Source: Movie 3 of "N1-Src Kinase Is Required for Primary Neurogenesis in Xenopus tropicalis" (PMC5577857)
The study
The authors inject Xenopus tropicalis embryos with antisense morpholinos that block splicing of n1-src, a neuronal splice variant of the Src tyrosine kinase, and examine the early nervous system and behaviour. A standard control morpholino is injected in parallel.

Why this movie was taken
It belongs to the touch-response assay, done at Stages 28 and 41, in which a stationary animal is lightly touched on its side with the tip of a pair of forceps. This file is the control condition at larval Stage 41: embryos injected on both sides at the two-cell or four-cell stage with 10 ng in total of the standard control morpholino. It is an ordinary colour video of whole live animals, with no fluorescent marker. There is a single view with black bars at left and right; the picture looks stretched vertically. The caption says embryos, but the first frame shows one animal. Playback is described as real time; no clock, frame interval or scale bar is given.

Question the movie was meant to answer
What, if anything, does a control-injected Stage 41 embryo do when touched, and how does its posture or position change?

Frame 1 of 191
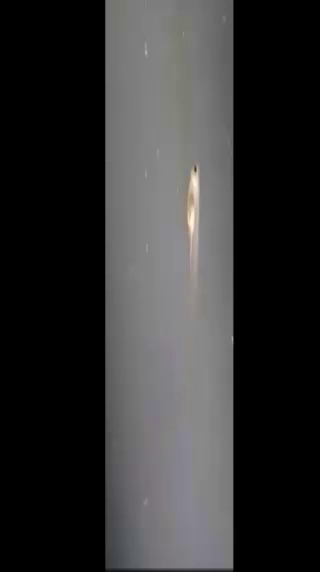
A Stage 41 *Xenopus tropicalis* larva is resting, its touch-escape circuit intact as far as one can tell and not yet challenged. The single dark, pigmented eye and the pale, yolk-rich belly bulging to one side show that it lies on its flank, with the trunk and translucent tail held straight; the stretched picture exaggerates its slenderness. No bend or forceps is visible, so the myotomes are probably not contracting strongly, although one frame cannot establish stillness.

From work in *Xenopus* tadpoles, touch on the trunk skin excites the free endings of Rohon-Beard neurons, whose cell bodies lie in the dorsal spinal cord. They drive sensory interneurons that carry the excitation across the cord and up to the hindbrain. There, descending excitatory neurons start and sustain swimming, while glycinergic commissural neurons make the two sides alternate. Motor neurons release acetylcholine onto the segmented myotomes, and bends travel from head to tail, pushing the animal forward.

The touch therefore tests the whole chain, from skin to muscle. Because the control morpholino should leave n1-src splicing alone, this larva provides the baseline: whether it responds, whether it only flexes or goes on to swim, and how it comes to rest.

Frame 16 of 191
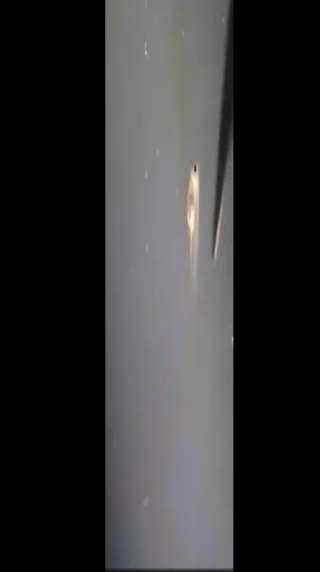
The larva stays at rest while the forceps approach, so its swimming circuit is still not visibly engaged. Its eye, belly and straight tail hold the same place and posture throughout, which now supports the stillness that the first frame could not establish. The forceps come in from the dorsal side, opposite the belly bulge, and the tip stops short of the skin, about level with the rear of the belly and the start of the tail.

Without contact, the Rohon-Beard endings have probably not been deformed enough to fire, leaving the hindbrain neurons that drive swimming below threshold. Any water movement or change in light made by the forceps has also not triggered a visible escape, although the young eyes, pineal or lateral line may detect such cues. This pre-touch stillness matters: a movement that begins on contact could be attributed to touch rather than to ongoing spontaneous swimming.

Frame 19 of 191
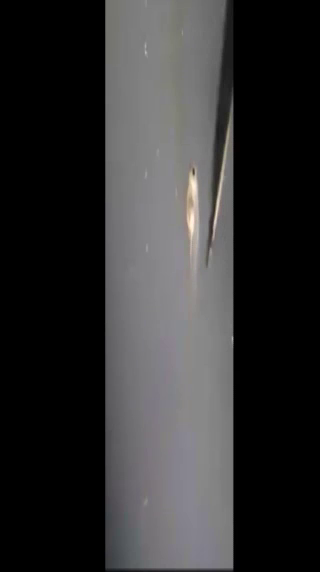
The larva shows its first small movement, possibly the start of a flexion. Its head holds place while the forceps tip closes in on the front part of the tail, inches toward the belly side, then in the last frame the eye also draws back toward the trunk. The rear of the belly barely moves and nearby debris stays put, so the animal itself has shifted.

Because this larva lies on its flank, myotomes shortening on its left or right side would bend it toward or away from the viewer, and its head would look shorter rather than sideways-curved. That fits a weak early contraction, but a slight roll or a push from displaced water would look much the same.

A gap still separates the tip from the visible tail, although the transparent dorsal fin may reach further and carries touch-sensitive endings. I therefore cannot yet tie the movement to contact, and propulsive swimming is not visible.

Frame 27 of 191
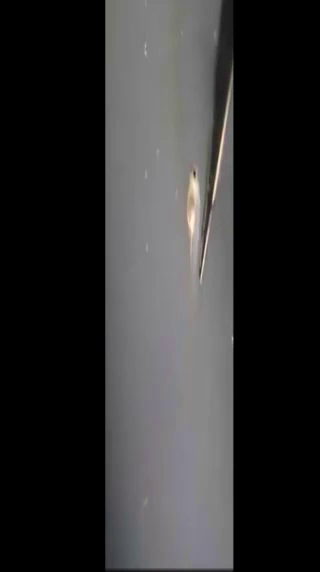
The larva has still not launched an escape: its belly and tail keep essentially the same place and line while the forceps tip slides tailward and closes to a narrow gap along the dorsal side of the tail. The eye edges very slightly toward the trunk but neither snaps back nor alternates. A slow creep fits a passive shift or roll better than a muscle twitch, so my earlier suggestion of a starting flexion now looks weaker.

The tip may already lie over the transparent dorsal fin, but the tail is not visibly pushed aside, so contact remains unproven. If the fin has been reached, the Rohon-Beard endings have probably been deformed too little or too recently to recruit the hindbrain swim neurons. In related *Xenopus laevis* tadpoles, a brief delay separates skin stimulation from the first bend, as excitation builds slowly in the hindbrain. These frames cannot tell a subthreshold touch from that delay.

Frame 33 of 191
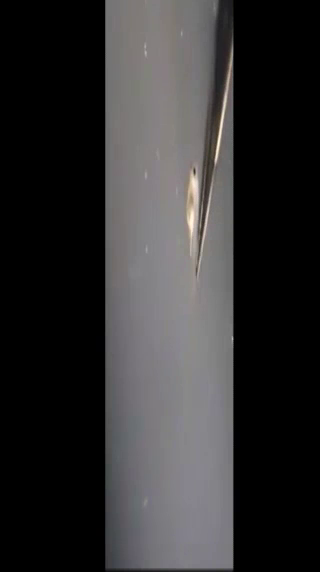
The larva still does not escape, even though the forceps have closed in along its back and tail and the tip now overlaps the dorsal edge of the tail. Its belly keeps its place, so no alternating myotome contraction is driving it forward. Its head is not quite still: the eye, which had drawn tailward by only a few percent of body length, eases about halfway back toward its resting position. That gradual return fits a small head tilt relaxing, or settling after displaced water, better than the start of an escape. The distal tail is harder to see behind or beside the forceps, so a small tail flexion could be missed, but there is no whole-body bend.

The overlap makes contact with the dorsal fin or tail more likely. It does not prove it, because this view cannot show whether the tip is at the skin's depth, and no tissue is clearly indented or pushed aside. If the tip has just touched, Rohon-Beard neurons may already be firing while hindbrain excitation is still building; if it is only above the skin, the sensory endings remain unstimulated.

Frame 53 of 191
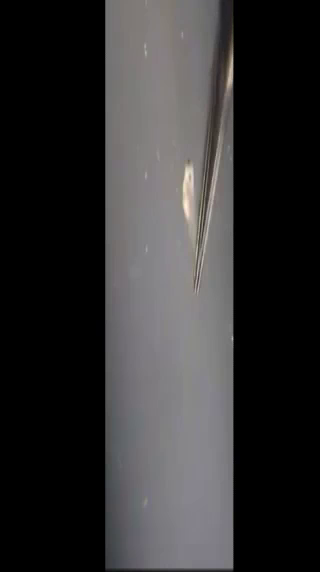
The larva now responds: after its eye has eased back to the resting position while the forceps shaft settles along its back and tail, it abruptly changes posture. The eye shifts slightly at frame 48, and by frame 49 the sharp side profile is gone, the head has drawn back toward the trunk and looks blunt. It stays drawn back through frames 50-51, edges forward at frame 52, and by frame 53 has extended forward and away from the forceps, with the tail base angled from the trunk. The shortening fits a fast flexion toward or away from the viewer, probably from myotomes contracting on one side, plus a roll. The two dark spots in the head could be both eyes, but a quickly moving head can also be caught twice within one frame, as the moving forceps are at frame 53.

The forceps hold still while the larva changes posture in frames 48-52, so its own myotomes, rather than a push, best explain the movement. The closed gap still makes touch the likeliest trigger, probably by shaft against trunk or fin, although contact itself is not seen. The long calm before it suggests that the earlier tip overlap was not effective contact, rather than the slow hindbrain build-up I proposed. Rohon-Beard input has probably now recruited motor neurons. Alternating bends are not resolved, so sustained swimming is still unproven.

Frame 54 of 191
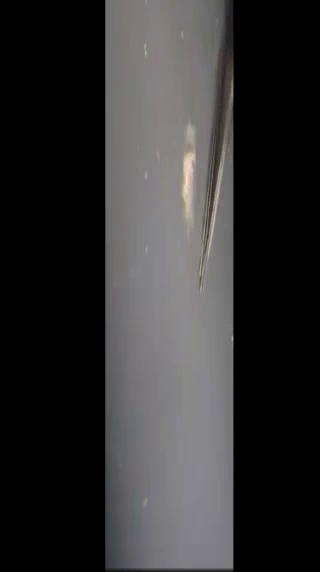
The larva is now driving itself forward: in a single frame step its head end lunges ahead by roughly a quarter of its visible length, and the tail follows clear of the forceps. The travel runs headward along the body axis, while the tip shifts slightly away to the dorsal side, so the forceps are not carrying the animal. This weakens the direct push I allowed for earlier and favours thrust from its own myotomes.

The escape has therefore gone beyond a flexion on the spot. Probably the hindbrain's descending excitatory neurons are now driving spinal motor neurons, and bends passing tailward push water backward. Alternation between left and right is still not shown: the body looks nearly straight, and motion blur and compression smear the head, hiding the eyes and any bend toward or away from the viewer. One strong tail stroke could also give this displacement, so continued travel is needed to establish swimming.

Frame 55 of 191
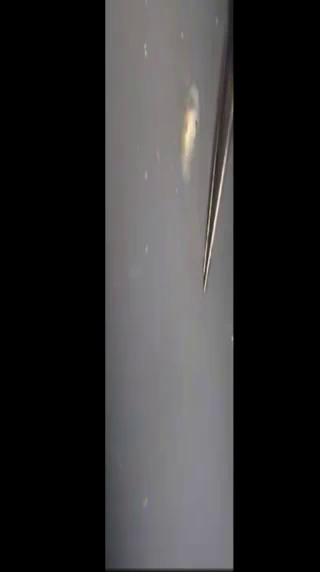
The larva keeps driving itself forward. Its head advances by about a third of its visible length and the rear end follows, while the forceps tip stays nearly in place and moves slightly away. This second forward step strengthens the case for self-generated thrust and makes swimming more likely, though one strong stroke followed by a glide could still explain it.

The body also changes line: the head now leans toward the forceps side, and the trunk and tail trail away from it. A turn of the whole animal, or a bend that comes into view as it rolls off its flank, would both look like this. The dark spot at the body's edge may be an eye, but blur prevents a reading of roll.

In hatchling *Xenopus laevis*, swim cycles run at about 10-25 Hz, so at ordinary video rates each frame may span much of a cycle. Commissural inhibition is probably alternating the two sides, but these frames cannot resolve it.

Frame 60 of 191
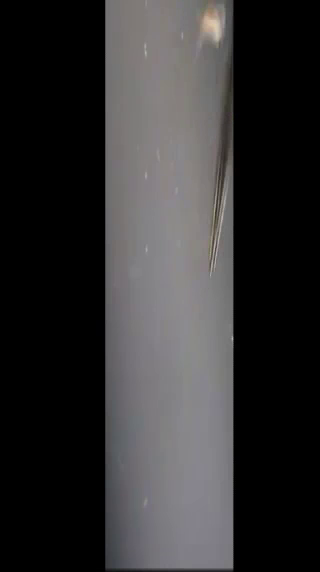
The larva keeps swimming, covering nearly another body length with no clear slowing, and it turns as it goes. A single stroke followed by a glide should fade quickly in an animal this small, so repeated thrust is now the better explanation. The apparent pauses coincide with repeated images and are not rests between strokes. The forceps barely move until they begin to withdraw near the end, far more slowly than the larva, so they are not carrying it.

The turn is toward the side from which the forceps came. Once the stretch is allowed for, the body tilts progressively until by frame 60 it lies almost across its starting line, so its short, blunt look is a change of heading rather than a collapse in length. At frame 59 the thin tail hangs at an angle behind the belly, so the trunk is bent as well. Probably hindbrain drive is still recruiting myotomes, with stronger or longer contraction on the inside of the turn, but left-right alternation remains unresolved.

The translucent leading end is probably the fast-moving head caught a second time within the frame. The dark spot behind it then fits an eye of a head that leads, without a folded body.

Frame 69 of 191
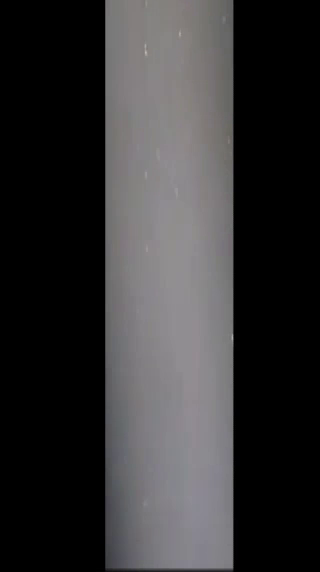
The larva swims right out of view, still bent and turning, so its touch response carries it roughly one and a half body lengths within the field and then beyond it. At frame 61 its body forms an arc, with the tail tapering at one end and the dark-eyed head curled toward the forceps side, and by frame 63 it is gone. Stationary debris shows that the animal left, rather than the camera moving. Such an arc is the clearest sign so far that the trunk myotomes are contracting strongly on one side. Left-right alternation is still unresolved.

The forceps were already well behind and are withdrawn over the same few frames, so the locomotion outlasted any contact. In hatchling *Xenopus laevis*, hindbrain excitatory neurons re-excite one another, helping to maintain swimming without further skin input (PMC6401594); a similar mechanism probably acts here.

The empty field through frame 69 shows no return, but cannot tell us whether the larva is still swimming. How its swimming ends, whether by fading drive or by bumping into something, is out of sight.

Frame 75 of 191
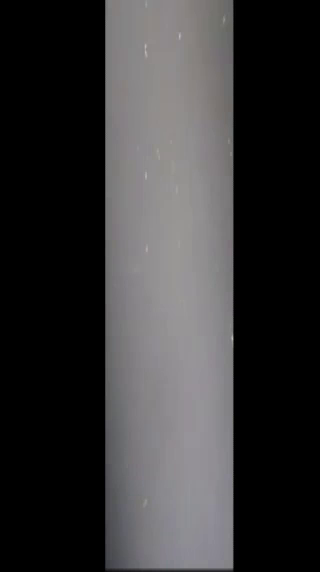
The larva stays out of view through frame 75, so nothing new can be read about its swimming. The debris holds its position, which means the camera has not followed the animal and the larva has not looped back across its resting place. That fits an escape that carries it away from the site of touch rather than a brief flexion followed by settling nearby.

Its motor state is now hidden. The hindbrain and spinal neurons may still be driving swimming, or the larva may already have stopped just outside the field. In hatchling *Xenopus laevis*, contact of the head or cement gland with a surface can end a swim through GABAergic inhibition, but whether this older larva has met the dish wall cannot be judged here.

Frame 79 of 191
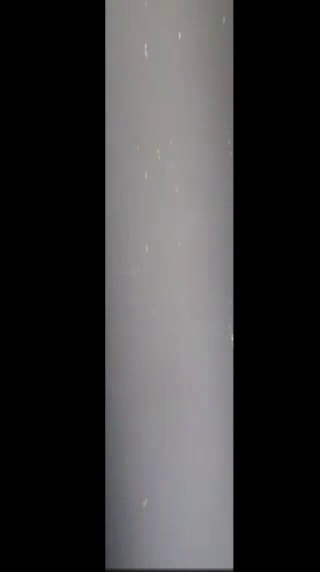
The larva is still out of view, so its escape has left it away from the resting place for these further frames, with no return. The empty field and unmoved debris say only that the animal has not come back. They do not measure how long its hindbrain and spinal circuits kept driving the myotomes, because a larva resting just outside the field and one still swimming would look the same here. Nor does the still debris show that the water is calm, since it may be stuck to the dish.

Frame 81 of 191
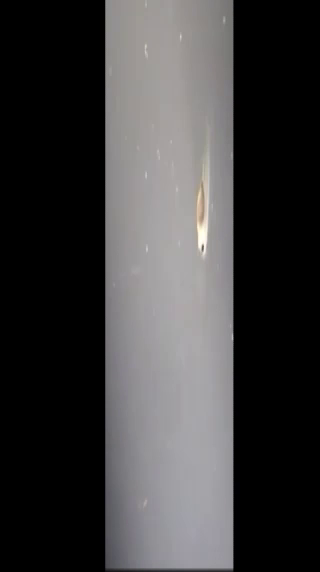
A *Xenopus tropicalis* larva is suddenly back in view, because a new touch trial has almost certainly begun rather than because the escape ended with a return. Between two consecutive frames the whole animal appears well inside the field, with no entry path and little smearing, whereas the fleeing larva advanced about a third of its length per step and blurred. The overall brightness jumps in the same step and a few new specks appear, while the main debris keeps its place, so this is a later recording of the same dish and view. It may be a second control larva, as the plural "embryos" suggests, or the first one again.

The larva faces the opposite way from the first. It shows one eye, its yolk-rich belly bulging to one side and a straight, translucent tail trailing behind, so it probably lies on its flank with no strong myotome contraction. With its head reversed but its belly toward the same edge, it rests on the other flank from the one the first larva lay on. No forceps are visible. One frame cannot show that it is still, so its swim circuit may be quiet, or the animal may be gliding.

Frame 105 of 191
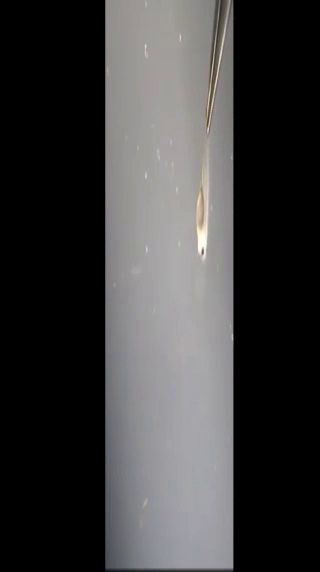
The larva rests through this interval, so the gliding I left open is ruled out and its swim circuit is probably quiet. Its belly, head and tail keep the same posture before any forceps appear, which also supports a new trial starting from a stationary animal.

The forceps then come in quickly from the dorsal side near the tail end, and by about frame 94 the tip lies where the faint end of the tail was. It reaches farthest headward by about frame 97, eases back by a few percent of body length and then holds almost still. The eye and belly edge headward by a tiny amount around their arrival while debris stays put. With no bend and no continued travel, this fits a push from displaced water or the tail tip better than myotome thrust.

The tip overlaps the thin tail fin in this view, but its depth is unknown and the tail end is now hard to see. As in the first trial, overlap alone has not triggered escape: Rohon-Beard endings, which also supply tail skin, may be untouched, or excited too weakly to recruit hindbrain swim neurons.

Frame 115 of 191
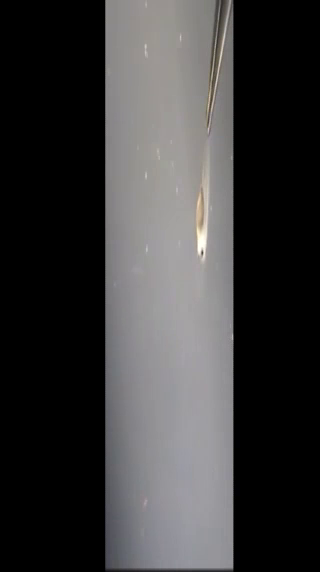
The larva stays at rest with the forceps held at its tail end, so its swim circuit is still not visibly engaged. Eye, belly and visible tail keep the same posture and place through frame 115, and the tip moves no more than a hair's breadth, without bending or displacing the tail. The lack of further headward drift also fits the small earlier shift being a passive push rather than the start of swimming.

The wait helps interpret the overlap. In hatchling *Xenopus laevis*, swimming usually starts within a fraction of a second of an effective skin stimulus. The tip has held since about frame 97, so at ordinary video rates a slow hindbrain build-up now looks less likely than a missed or subthreshold touch. Rohon-Beard neurons in *Xenopus* respond mainly to brief, changing deformation and adapt quickly, so even a tip resting lightly on the fin might give little ongoing drive. A fresh movement against the skin is probably needed.

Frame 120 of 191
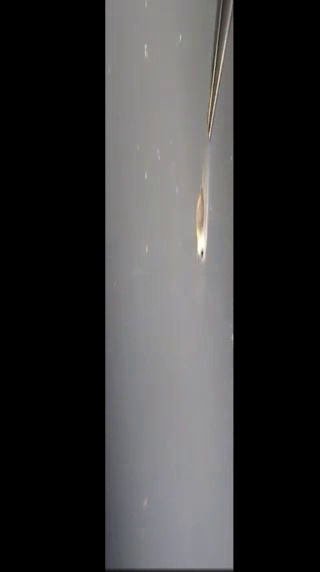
The larva still rests, although the forceps have begun to move again: from about frame 118 the tip slides a short way headward along the line of the tail. Its eye, belly and visible tail keep their place, so neither a bend nor thrust from the myotomes has followed, and the tail is not visibly pushed aside.

This is the kind of fresh movement that could excite fast-adapting Rohon-Beard endings in the tail fin, if the tip is at the skin. The continued rest fits a tip that lies above or beside the fin, or a touch that excites too few endings to bring the hindbrain swim neurons to threshold. Because the advance is only a couple of frames old, a response still building in the hindbrain is also possible, and the next few frames should help separate these. A slow approach close to the tail is, so far, not enough to trigger escape.

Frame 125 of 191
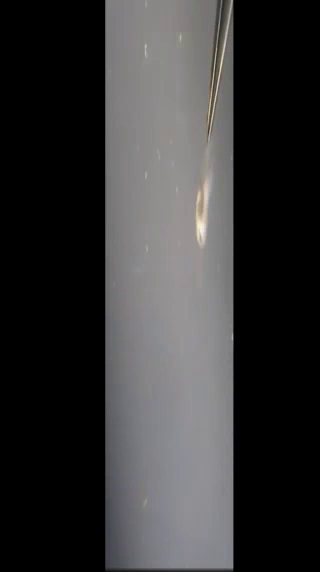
The larva now responds: after resting through frame 123 while the tip crept headward along the tail, it tilts its eye and trunk very slightly at frame 124 and abruptly changes posture at frame 125. The head draws back toward the tail, the eye blurs toward the belly side and the visible tail base swings dorsally. A push from the tip would drive the body headward, so this shortening instead favours its own myotomes, probably a strong flexion toward or away from the viewer with some roll. The first trial opened in much the same way.

The response follows the tip's renewed advance, not its long hold, which supports fresh skin deformation as the trigger. Rohon-Beard neurons supplying the tail have probably now recruited motor neurons through spinal and hindbrain interneurons. Contact itself is still unseen, so the delay cannot be measured. No forward travel has occurred yet, so this is a flexion, not yet demonstrated swimming.

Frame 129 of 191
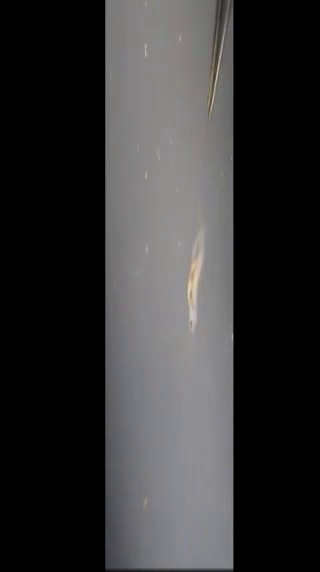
The larva turns its flexion into forward escape, so this second touch also produces locomotion. The blunt, shortened head re-extends at frame 126, almost to where it rested, and from frame 127 the animal moves headward with the tail trailing. By frame 129 its leading end has advanced more than half a body length. The forceps are already withdrawing the opposite way, so they cannot be pushing it, and its own myotomes probably supply the thrust. Frame 128 repeats 127 and is not a pause. The two real forward steps are nearly equal, which fits repeated strokes better than a fading glide, though the run is still short.

The sequence fits an initial strong contraction handing over to swimming, probably as hindbrain excitatory neurons recruit spinal motor neurons tailward. The trunk curves, and at frame 129 the tail appears splayed into two faint copies side by side. As the leading head is also caught twice, with its dark eye repeated farther back, the splay probably records the tail at two positions during a sideways sweep. That is direct support for a beating tail, although one sweep cannot show full left-right alternation.

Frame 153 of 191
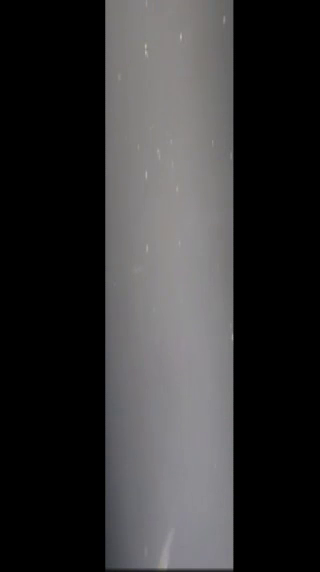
The larva sustains its escape but slows, so the second touch also evokes swimming well beyond the initial flexion. It covers about a body length by frame 133, then less than half a length over each of the next two four-frame intervals. It keeps going unevenly until only the pale tail remains in view at frame 153. The forceps are gone by frame 133, so continued travel does not depend on contact.

At frames 130–131 the tail is again caught at two sideways positions within one frame, as a beating tail would be. A passive glide should fade quickly in so small an animal, and the larva still travels well over a body length after frame 133, which favours weaker or slower myotome strokes. In hatchling *Xenopus laevis*, the swim cycle lengthens as swimming continues (PMC8699619); a similar decline is plausible here, though strokes cannot be counted.

The larva also appears to roll. A bulge beside the trunk, probably the pale belly, lies by frames 136–141 on the opposite side of the body axis from where the belly rested, and one clear eye leads. Its ballasted belly rotates a swimming hatchling *X. laevis* dorsal-up (PMC8699619); here the side view suggests that the larva rolled past or around that posture rather than staying upright. Full alternation remains unresolved.

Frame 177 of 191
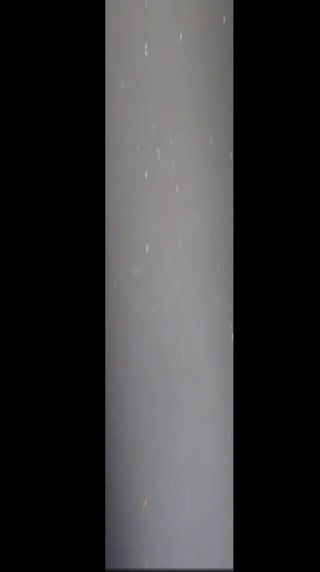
The larva completes its exit, so this second touch, like the first, ends with the animal swimming out of view rather than flexing and settling where it lay. Its tail, the last part visible at frame 153, is gone by frame 157, and the larva does not return through frame 177. It was therefore still moving as it left, although those last few frames cannot separate a weak stroke from a glide.

How the swim ends stays hidden. Hindbrain drive may fade, or contact with the dish wall may stop it.

Most debris keeps its place, but a few specks drift. One beside the exit path moves slowly in the direction in which the larva left and loses speed, which fits water dragged along by its swimming. The drift is tiny compared with the escape, so a current is unlikely to have carried the larva away, which again favours thrust from its own myotomes.

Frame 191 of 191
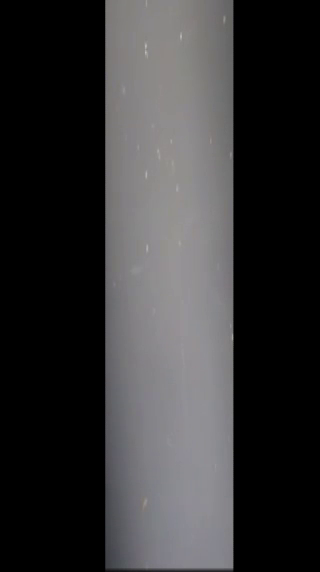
The larva stays out of view to the end of the movie, so the second trial closes as the first did, with an animal that has left its resting place and not come back. One speck still drifts slowly while the other debris stays put, which again is far too little flow to explain the departure.

Together, the two trials give the control baseline: a resting larva, approached closely by forceps, abruptly flexes and then swims headfirst out of the field, covering roughly one and a half body lengths in view in the first trial and more than two in the second. With the control morpholino, the route from skin endings through spinal cord and hindbrain to the myotomes therefore appears to work well enough to start locomotion and sustain it after the forceps withdraw.

Three things remain unshown: the moment of skin contact, full left-right alternation, and how swimming stops. Two trials, possibly of one larva, cannot give a response rate, and this movie alone says nothing about what n1-src does.

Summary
From other *Xenopus* work, trunk touch excites Rohon-Beard neurons. Spinal interneurons relay this to hindbrain neurons, which drive motor neurons and myotomes alternately on the two sides. The movie shows only the behaviour of this chain. With no clock, times are frame numbers.

In the first trial, a control larva rests on its flank while forceps close in (frames 1–47), apart from a small head shift at 18–19 that relaxes by about 41. It abruptly changes posture at frames 48–49, probably by flexing and rolling, while the forceps hold still. It drives headward from 53–54, turns toward the forceps side, bends into an arc at 61 and is out of view by 63. The field stays empty until a cut brings in a resting larva at frame 81, facing the other way. It holds still beside the forceps through frame 123, tilts slightly at 124, shortens at 125, re-extends at 126 and moves headward from 127. It slows after about frame 133 and is gone by 157, without returning by 191.

Travel continuing after the forceps withdraw favours sustained myotome thrust, probably maintained by hindbrain and spinal excitation. The second larva's tail is caught at two sideways positions within single frames (129–131), which supports tail beating. Full left-right alternation and stopping were not seen.

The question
Partly, though the overall response is clear. In both trials, a resting control larva abruptly changes posture and then swims headfirst out of view. Frames 1–47 and 81–123 show rest, broken only by tiny shifts; 48–53 and 124–126 show the posture change, probably a flexion with roll. Frames 53–62 and 127–156 show travel over roughly one and a half body lengths in view in the first trial and more than two in the second, so the larva does not merely flex in place. Frames 63–80 and 157–191 show no return.

Touch is the likeliest trigger, but skin contact is never resolved, so latency cannot be measured. Two trials, possibly of one larva, give no response rate, and the effect of n1-src knockdown needs the comparison movie.

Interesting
1. The second larva ignores forceps held at its tail (about frames 97–117) but responds after they advance again, although the tip then regains only about the level it had reached at frame 97. Fast-adapting touch endings could explain this, as could a difference in depth, so that the tip had not reached skin before. Confidence is low. A force-controlled probe viewed from the side, with Rohon-Beard recording, would separate them.

2. The second swim slows while still in view, whereas the first shows no clear slowing before leaving. Declining excitation is plausible, but the first swim may simply have left too early. Confidence is moderate for the slowing, low for the cause. High-speed, wide-field video with ventral-root recordings would show whether stroke frequency or amplitude falls.

3. Both escapes start headward, but the first larva then turns toward the side from which the forceps came, while the second keeps a nearly straight course and probably rolls. Body axis may set the initial direction, with later turning or roll less tied to the stimulus. Confidence is low with two trials. Varying touch site and approach angle, with simultaneous top and side views, would test whether the first flexion steers.

